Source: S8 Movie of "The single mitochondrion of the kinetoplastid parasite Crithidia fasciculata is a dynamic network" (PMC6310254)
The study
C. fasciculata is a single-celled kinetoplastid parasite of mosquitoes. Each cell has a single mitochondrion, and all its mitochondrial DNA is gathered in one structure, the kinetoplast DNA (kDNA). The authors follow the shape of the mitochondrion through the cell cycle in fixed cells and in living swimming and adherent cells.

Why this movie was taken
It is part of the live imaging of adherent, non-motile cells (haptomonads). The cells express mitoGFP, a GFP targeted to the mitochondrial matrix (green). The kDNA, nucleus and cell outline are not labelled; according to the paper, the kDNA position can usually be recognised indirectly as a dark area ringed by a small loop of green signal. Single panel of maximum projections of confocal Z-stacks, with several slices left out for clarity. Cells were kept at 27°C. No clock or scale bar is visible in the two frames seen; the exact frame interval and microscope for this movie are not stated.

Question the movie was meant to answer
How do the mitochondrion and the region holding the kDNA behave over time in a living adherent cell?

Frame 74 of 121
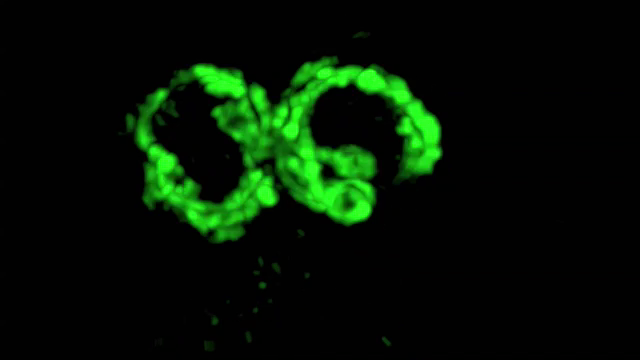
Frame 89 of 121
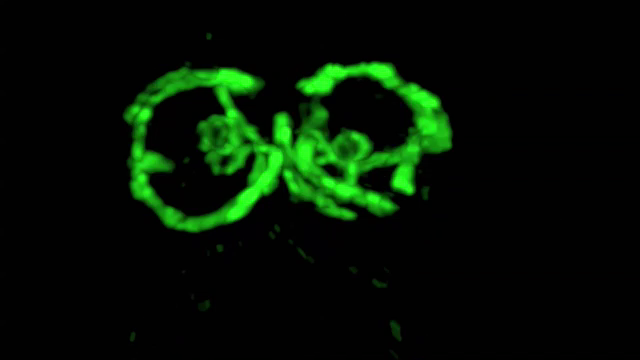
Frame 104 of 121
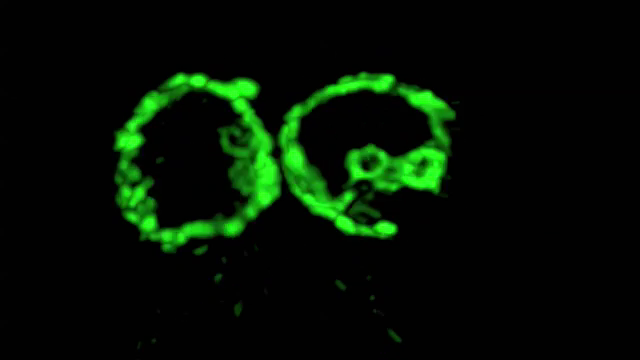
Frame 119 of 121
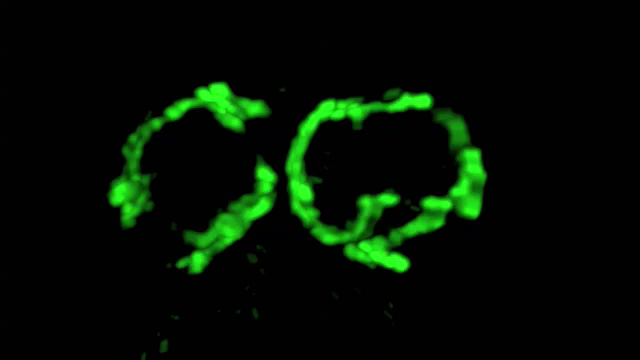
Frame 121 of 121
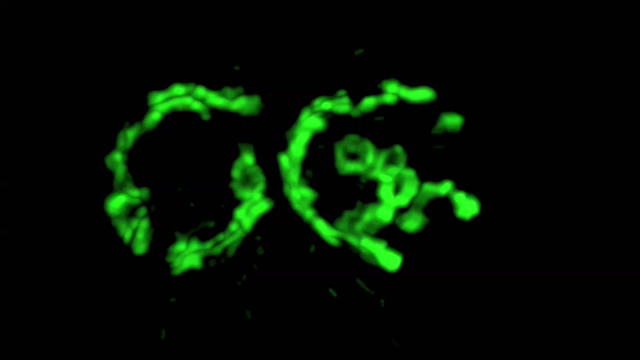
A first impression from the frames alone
Supernumerary matrix rings form in the daughters, up to a chain of three. Seen: two stacked rings sit beside the inner wall of one daughter at 100. The other shows two joined dark-centred rings at 104, stacked pairs at 107-114 and three linked rings at 121. Known: a newly divided cell would be expected to hold one kDNA network. Inference: some rings must be something else, such as tubules curled into toroids, a fenestrated matrix sheet, or a remnant of the segregation apparatus. Early kDNA re-replication is less likely. Their recurrence makes random noise a poor explanation, and it weakens the use of a loop as a kDNA proxy.

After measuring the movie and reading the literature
Extra mitochondrial rings probably come from the projection
In one dividing Crithidia cell the two daughters sometimes seem to hold two or three small mitochondrial rings, but the number changes from one frame to the next without lasting, so these are more likely one moving ring or overlapping tubules flattened into one image than new structures, although the slices needed to prove this are not available.

The test that would decide this, following a ring through single timed slices, cannot be run: only projections are available and the scan time is not stated. What follows rests on one dividing cell and its two daughters, with support from a second division.

Crithidia keeps its mitochondrial DNA in one network, and the paper uses a small green loop as its sign in live cells. The first reader saw two, then three loops in the daughters and proposed extra matrix rings.

Several rings do appear in single frames: two at 100, 101, 104, 107, 109, 114 and 115, about three at 121. The middle ring of the three is weak. But doubled rings are present from 74-78, soon after the loop divides. The ring finder gives two or more hits in 13 of 48 right-daughter frames and 4 of 48 left. The right daughter has more late than early (9 against 4 of 24); the left has fewer (1 against 3).

The rings show no lasting identity. A multi-ring frame is followed by another in only 2 of 12 right and 0 of 4 left cases, and the count is no more alike between neighbouring frames than after shuffling. Finder errors add to this. Meanwhile the marked loop shifts about one ring diameter per 30 s while the outline shifts far less.

I infer, but have not shown, that one swinging loop is caught at several places within a stack. Signs that objects move during scanning are a tubule repeated as a ladder at frame 114 and, in S7, ragged scan lines and echoed rings. In 16 S7 frames that I chose, 6 show a clear single ring, 4 a doubled one, 6 are unclear. Ordinary overlap with tubules explains some cases.

Several results do not help this reading. Ring count does not follow change in the outline. The like size of the rings is partly built into the finder. Rings toward the lower right are brighter, and single-ring frames do not clearly show the same trend (p 0.19), so a second real structure is possible. I give projection effects 78%, real extra rings 17%, extra DNA networks 2%.

The paper reports the loop, its motion and division; Fig 6C follows this cell to frame 76 with one arrow per daughter. Fig 4 and Fig 5 show other cells. Neither it, in the passages read, nor my searches describe several rings per daughter. What remains is a caution: rings in such projections should not be counted as kDNA, or as new structures, without the slices.

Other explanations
(a) Overlap of one loop with ordinary tubules or a fenestrated sheet, about 28%, counted within the 78%. For: the paper reports such sheets and loops; some hits are plain gaps. Against: evenly rimmed round pairs at 104, 109, 115.
(b) Real extra matrix rings, about 17%. For: a bright lower-right ring recurs (104, 114, 115, 121), and the late excess in the right daughter. Against: little persistence at 30 s; single rings at 112 and 116; none seen at 119. Real rings that last under 30 s, or that leave the kept slices, are not excluded.
(c) Extra kDNA networks or early re-replication, about 2%. No DNA label; doubled rings appear soon after division; the number also falls.
(d) Noise or deconvolution speckle, about 3%. Against: hand-marked multi-frame rings mostly have rim 126-255 against hole 1-83 grey levels; the middle ring of 121 may belong here.

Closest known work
Nearest, opened: PMC6310254 (source): same cell, the kinetic loop, its division, fenestrated sheets. Left over: several rings per daughter in one projection, which I read as a caution on method and not as new biology. PMC11520290 (opened, passages): Crithidia attachment; kDNA by DAPI in fixed cells, nothing on loop number in the passages. PMC10195081 (opened, passages): 3D electron microscopy of Leishmania haptomonads, including dividing ones; the passages returned do not describe kinetoplast rings. Abstracts only: PMC5499208 (maximum projection can mislead; not this motion case), PMC5397073 (T. brucei nabelschnur between daughter kDNAs), PMC10624822 (donut-shaped mitochondria passed from ageing mothers; animals). Six searches gave no report of several pocket rings.

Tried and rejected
First ring detector fired along the cortex: dropped. Area-closing hole finder missed clear rings: not used for counts. Strict radial finder kept, with misses and false hits. Equal size as strong evidence: withdrawn, because the finder limits radius. Link between ring count and outline change: none found. Steady accumulation from 98: rejected, although the right daughter has more multi-ring frames late. Repeated frames or heavy clipping: no two consecutive frames identical, 0.8-2% saturated pixels in sampled frames. S2 as a still control: too coarse.

